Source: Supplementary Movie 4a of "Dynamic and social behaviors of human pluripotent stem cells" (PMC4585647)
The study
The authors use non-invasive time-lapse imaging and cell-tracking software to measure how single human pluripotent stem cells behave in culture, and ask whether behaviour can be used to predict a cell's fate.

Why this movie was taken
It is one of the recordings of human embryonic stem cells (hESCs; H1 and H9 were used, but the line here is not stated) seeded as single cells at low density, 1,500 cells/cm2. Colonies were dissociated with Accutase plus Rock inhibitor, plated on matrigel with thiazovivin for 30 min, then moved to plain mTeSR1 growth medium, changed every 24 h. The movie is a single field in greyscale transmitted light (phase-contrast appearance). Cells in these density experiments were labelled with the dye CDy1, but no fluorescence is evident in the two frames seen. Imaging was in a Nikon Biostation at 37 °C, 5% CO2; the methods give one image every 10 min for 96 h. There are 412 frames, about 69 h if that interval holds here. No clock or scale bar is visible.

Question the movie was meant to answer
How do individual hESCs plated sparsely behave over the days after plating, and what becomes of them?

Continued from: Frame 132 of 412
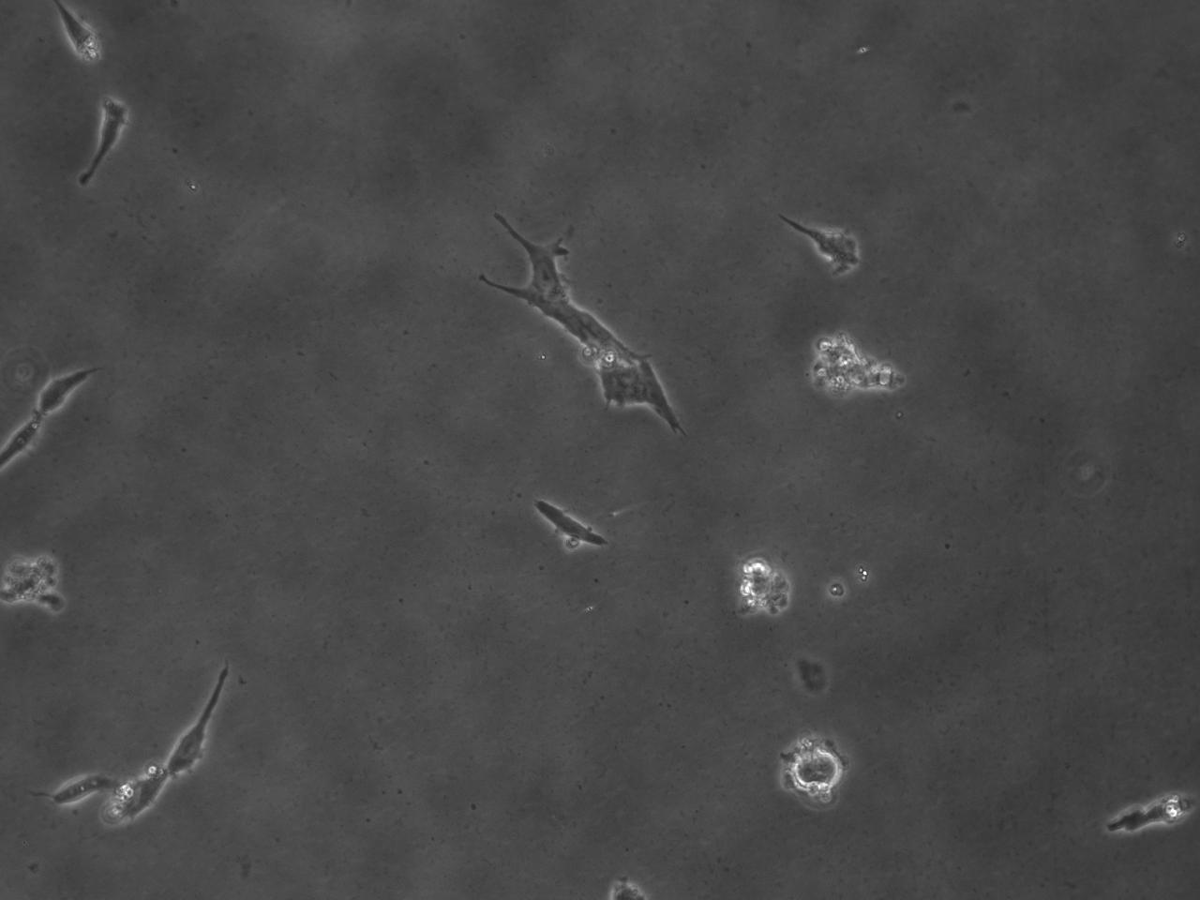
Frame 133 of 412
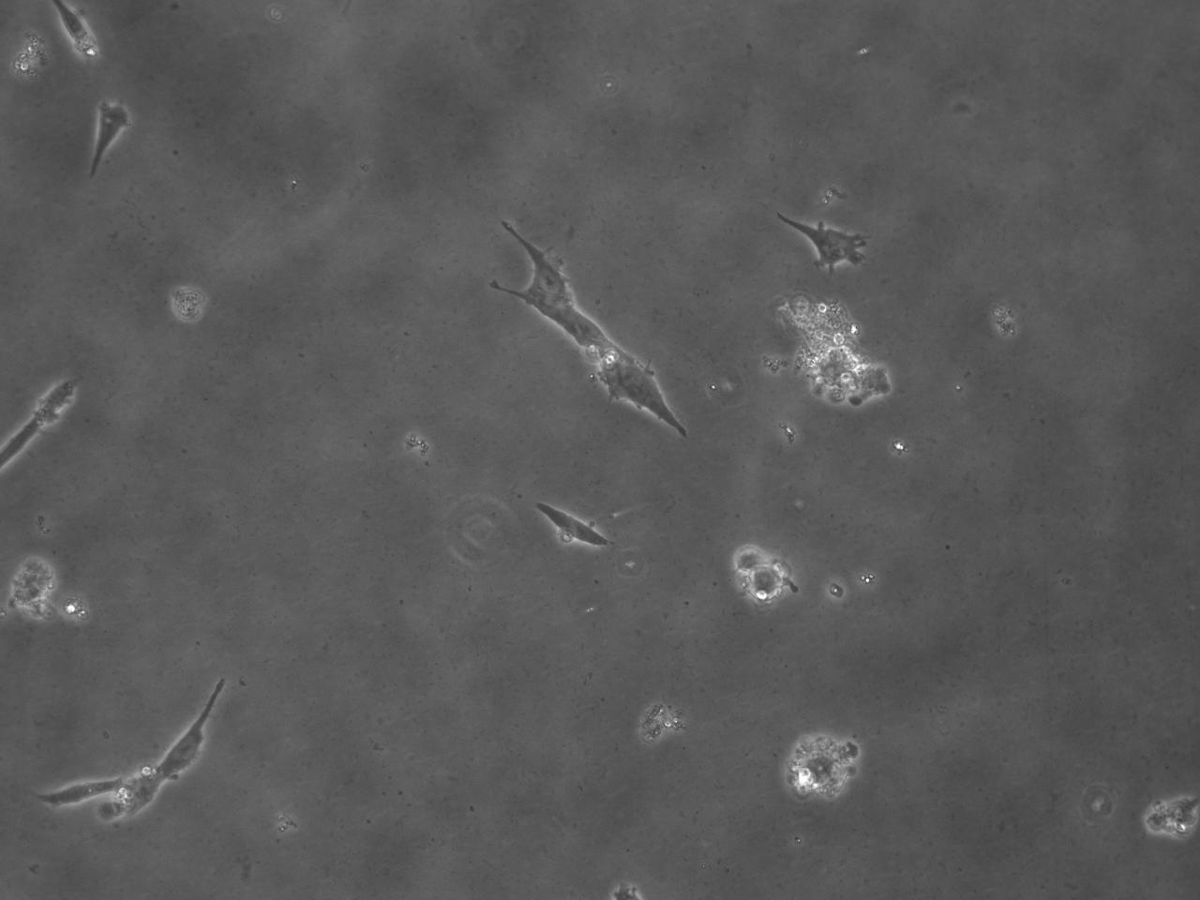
The shaken culture is splitting into cells that hold on and cells that continue to collapse. Over nominally 10 minutes the central group and the lower-left chain keep their contacts and processes, so their adhesions withstood the disturbance. The upper-right cell flattens from a lobed shape into a spiky polygon, early recovery.

The two contracted masses on the lower right do not re-spread. Their lobes rearrange into new rounded bulges, which fits active blebbing, with cortical actomyosin squeezing cytoplasm through weakened membrane attachment. That favours apoptosis but does not prove it. The spread cell near the lower-right edge also balls up, and one of the left-edge pair shortens and turns granular.

Granular bodies now lie on previously bare matrix, while faint ringed ones still float above focus. The wash therefore suspended some dead material rather than removing it all, correcting my last note. The right-hand mass's sudden granular extension is probably partly such settling debris, though fragmentation of its own cells could contribute.

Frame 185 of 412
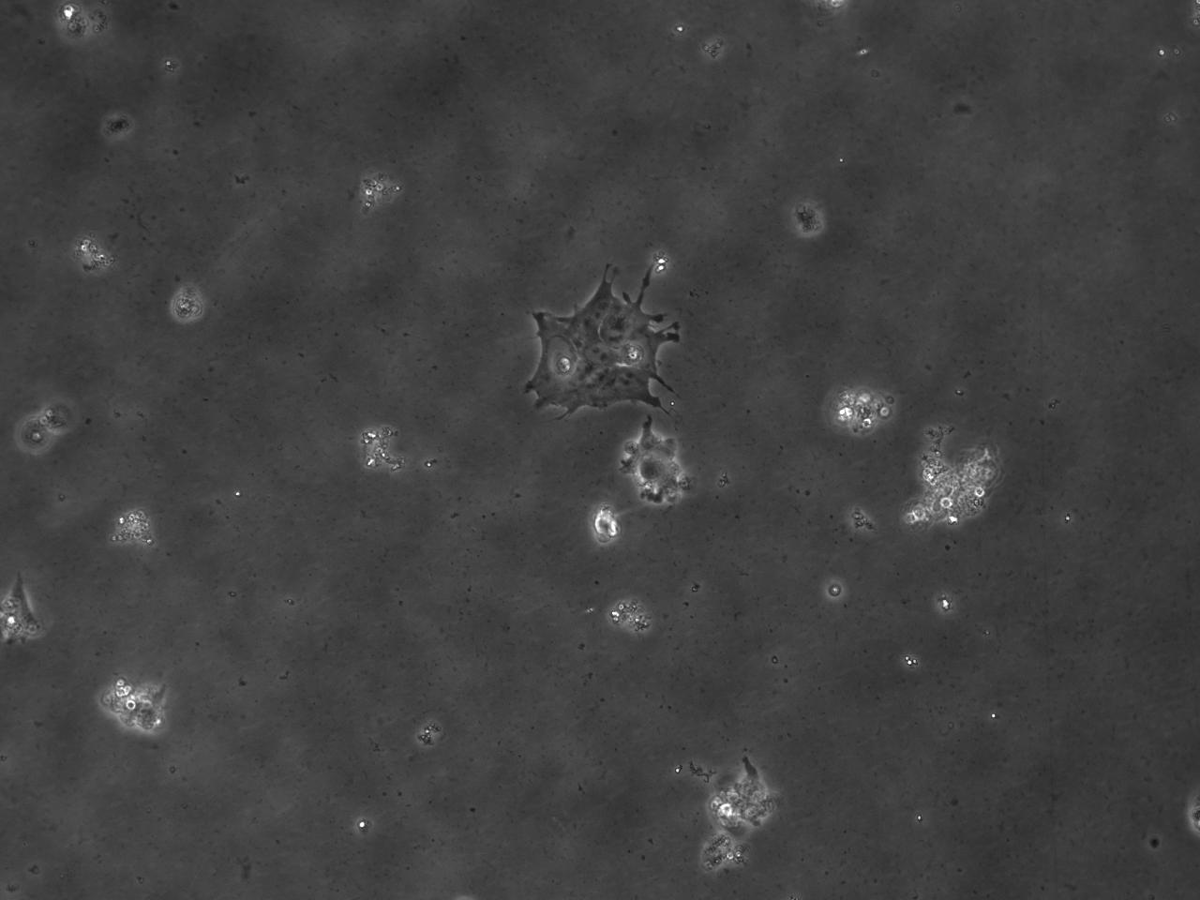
The central group is becoming an epithelial-like colony while nearly every cell outside it contracts. Over nominally 8-9 hours its band shortens, widens and flattens into one broad sheet with inconspicuous internal borders and spiky outer edges. Stronger cadherin junctions probably let its members share tension, leaving protrusion mainly at the free rim. No division is evident, so this is rearrangement rather than growth.

The lower-left chain and upper-right cell collapse within about 90 minutes, so I overstated the chain's resilience and that cell's recovery. The upper-right and upper-left cells later shrink to dim remnants, fitting death. The lone daughter below centre keeps its spindle shape for hours, then contracts and rounds up late; mitosis or death remains possible.

Blebbing was a poorer sign of apoptosis than I suggested: one lower-right mass blebs yet travels about three body lengths toward the colony. It touches the tip of the colony's tail midway, but they part within about 90 minutes, so contact alone does not recruit it. A lobed left-edge mass re-spreads. The right-hand granular mass separates early from a compact blebbing body, then hardly changes, and is probably debris or dead.

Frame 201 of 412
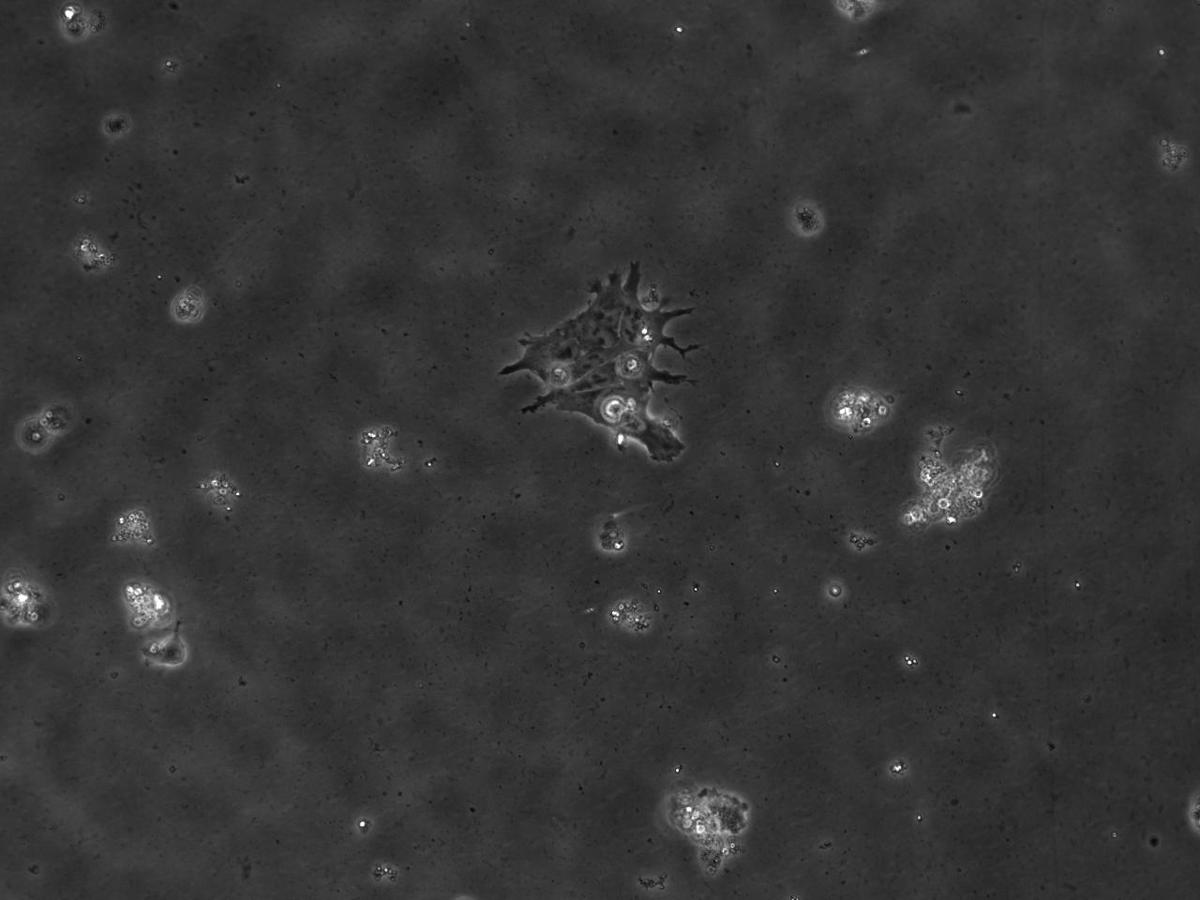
The central colony is gaining cells by recruitment. The blebbing lower-right mass touches its lower edge again within nominally 50 minutes, and this time it stays, flattening against the edge and becoming by frame 201 a spread extension with a leading lobe. Nascent cadherin contact probably lets it settle, though a bright seam suggests the junction is immature. The colony's free rim keeps remaking its spikes.

Rounded, debris-laden cells elsewhere still switch between states. The lower-left mass crawls about two body lengths; a spread cell then emerges from it, tethered to a granular body, and contracts again. The chain's collapse was therefore not complete death. The left-edge cell contracts, re-extends and balls up again, as if contractility repeatedly overcomes its adhesion.

The lone daughter below centre stays round, then dims and turns granular without dividing, so death now seems likelier than mitosis. Several granular clusters glide steadily downward without protrusions, probably loose debris drifting rather than cells migrating.

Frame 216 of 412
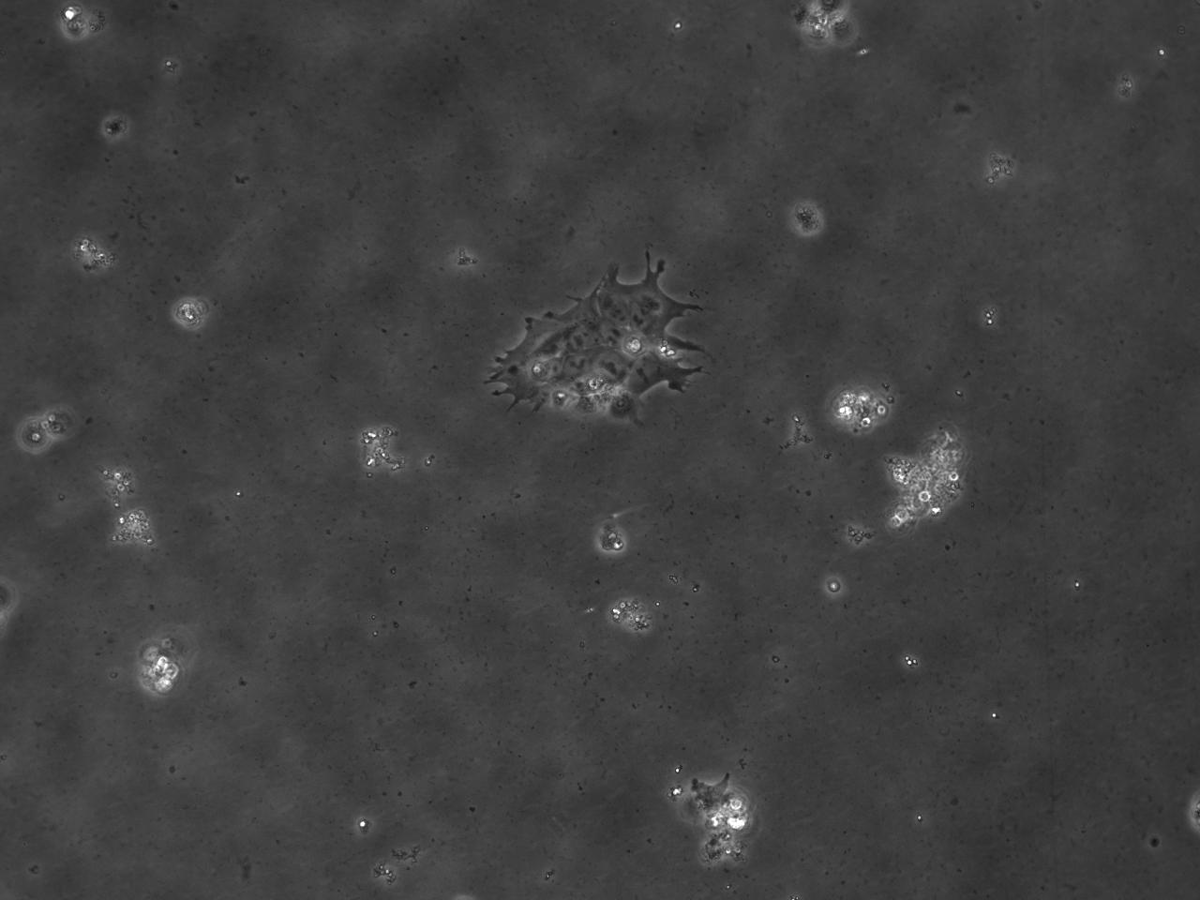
The central colony is absorbing its recruit and restoring a shared outline. Over nominally 2.5 hours, the newcomer's protruding lower lobe shortens and is drawn into the group, mostly within the first 80 minutes. The colony becomes a broader oval, still spiky at its free rim. Strengthening cadherin contacts, coupled to actomyosin, probably pull the newcomer in. Bright bodies gather along that lower margin, probably debris it carried or dying cells, though rounded live cells are possible. No division is evident.

The bottom mass also contains a living cell: a flattened, spiky cell pushes out from among its bright lobes over the last hour or so. A drifting bright speck stops beside its process, perhaps caught by it. At lower left, the tethered cell rounds, briefly re-extends, then pulls into one lobed mass with its granular partner, so contraction again wins there.

Other granular clusters now glide sideways rather than downward, which fits debris carried by currents. The right-hand mass changes little, still fitting death.

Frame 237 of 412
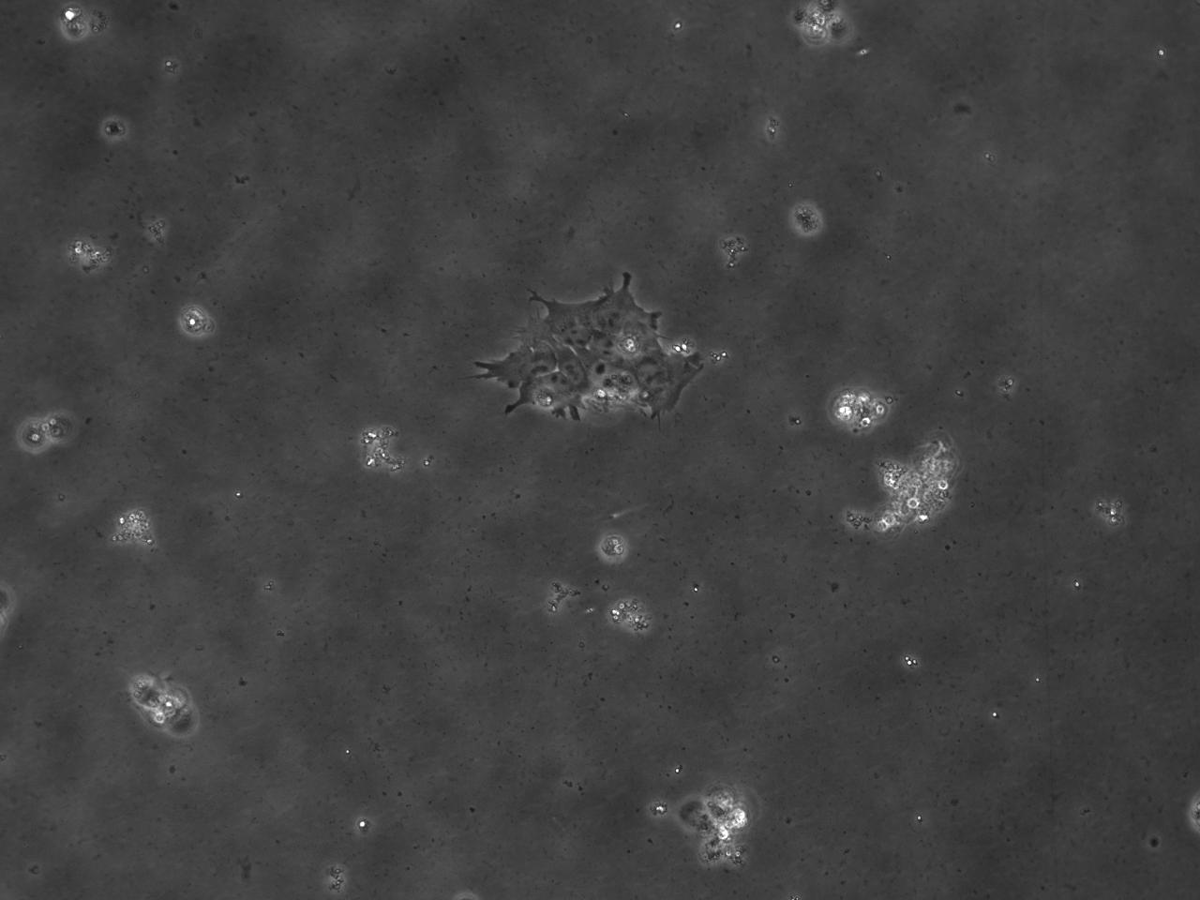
The central colony is remodelling its rim without growing, while survivors outside it still fail to keep a spread shape. Over nominally 3.5 hours its upper-right spikes retract, the outline passes through a rough triangle, and new processes reach out at the left, where one long extension comes and goes within about an hour. Local Rac/Arp2/3-driven protrusion probably competes with retraction at the free edge while cadherin junctions hold the interior together. The lower margin, where the recruit entered, flattens and carries fewer bright bodies, so some were probably rounded cells that re-spread or debris that was shed. No division is evident.

The bottom mass withdraws its spiky cell within about 30 minutes and stays lobed, so that spreading was only transient. The lower-left mass keeps throwing out and reabsorbing large lobes, fitting active actomyosin-driven blebbing in a cell that is still alive. The daughter below centre stays round and granular and neither spreads nor divides, which further favours death.

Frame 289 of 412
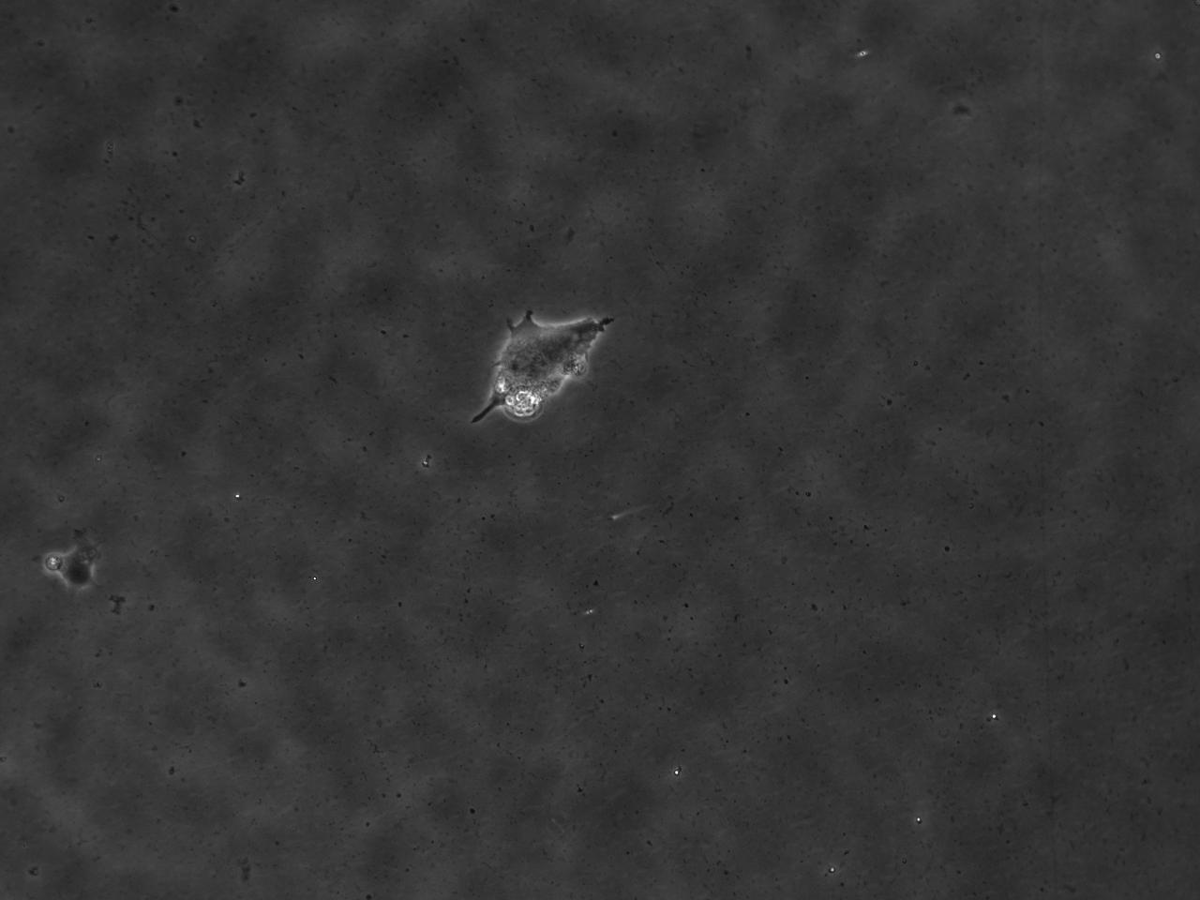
The culture is now reduced to one colony and one small outlier, because only these kept a firm grip on the matrix. At nominally 44-45 hours nearly every rounded or granular body disappears at once, fitting the second medium change. Both the right-hand and bottom masses go, so they were dead or too weakly anchored, despite the bottom mass's earlier spreading.

The lower-left blebbing mass crawls several body lengths up the left side before the wash. A small, spread cell carrying a round body remains there afterwards, almost certainly the same cell, supporting my reading that it was alive.

Within the colony, a haloed sphere appears within 10 minutes, holds for about 40, then gives way to bright granules. It could be a mitotic or temporarily rounded cell, but no daughters can be resolved. The whole colony also creeps leftward, while marks on the matrix stay put. After the wash it keeps spread spikes for a time, then contracts over about 3 hours into a small, thicker body with a bright rim and a lobed cluster at its lower edge. Actomyosin tension probably outweighs matrix adhesion; compaction or cell death could both contribute, and re-spreading would separate them.

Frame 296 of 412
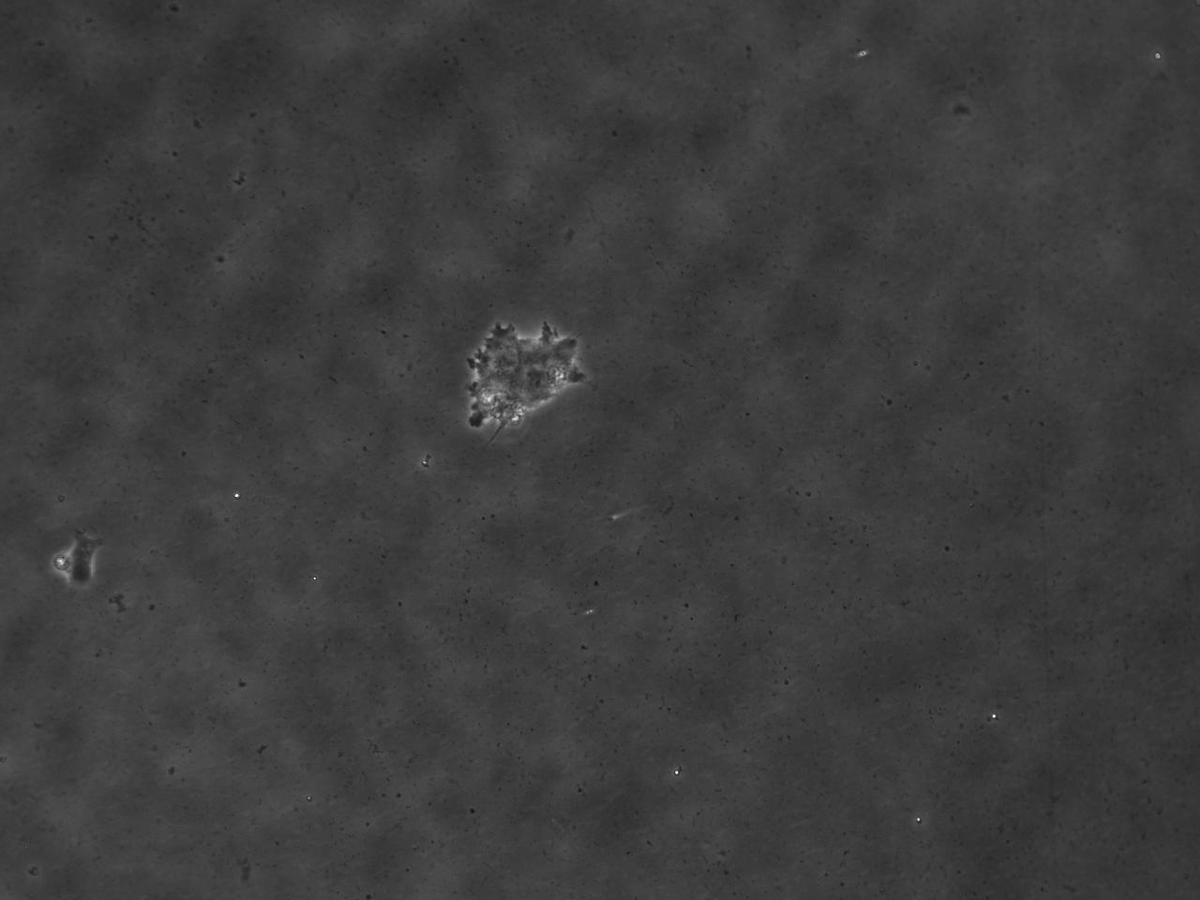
The colony is alive and actively remodelling its rim, which argues against its earlier contraction being wholesale death. Over nominally 70 minutes its few long, tapering processes extend, shift and then retract, the last of them within about 30 minutes. Many short, dark lobes and spikes replace them around most of the edge, leaving a blunter outline. Probably Rac/Arp2/3-driven protrusion is restarting at many sites while actomyosin still limits overall spreading. The colony has not clearly grown in area, so this is only partial recovery.

The bright lobed cluster at the lower margin loses its height and brightness within about 20 minutes, leaving scattered granules. A faint, thin ring then persists beside that margin, fitting a swollen bleb or the ghost of a lysed dying cell, though an out-of-focus body is possible. Loss of one member could thus coexist with a viable colony.

The outlier holds its place and lengthens slightly, still carrying its round body.

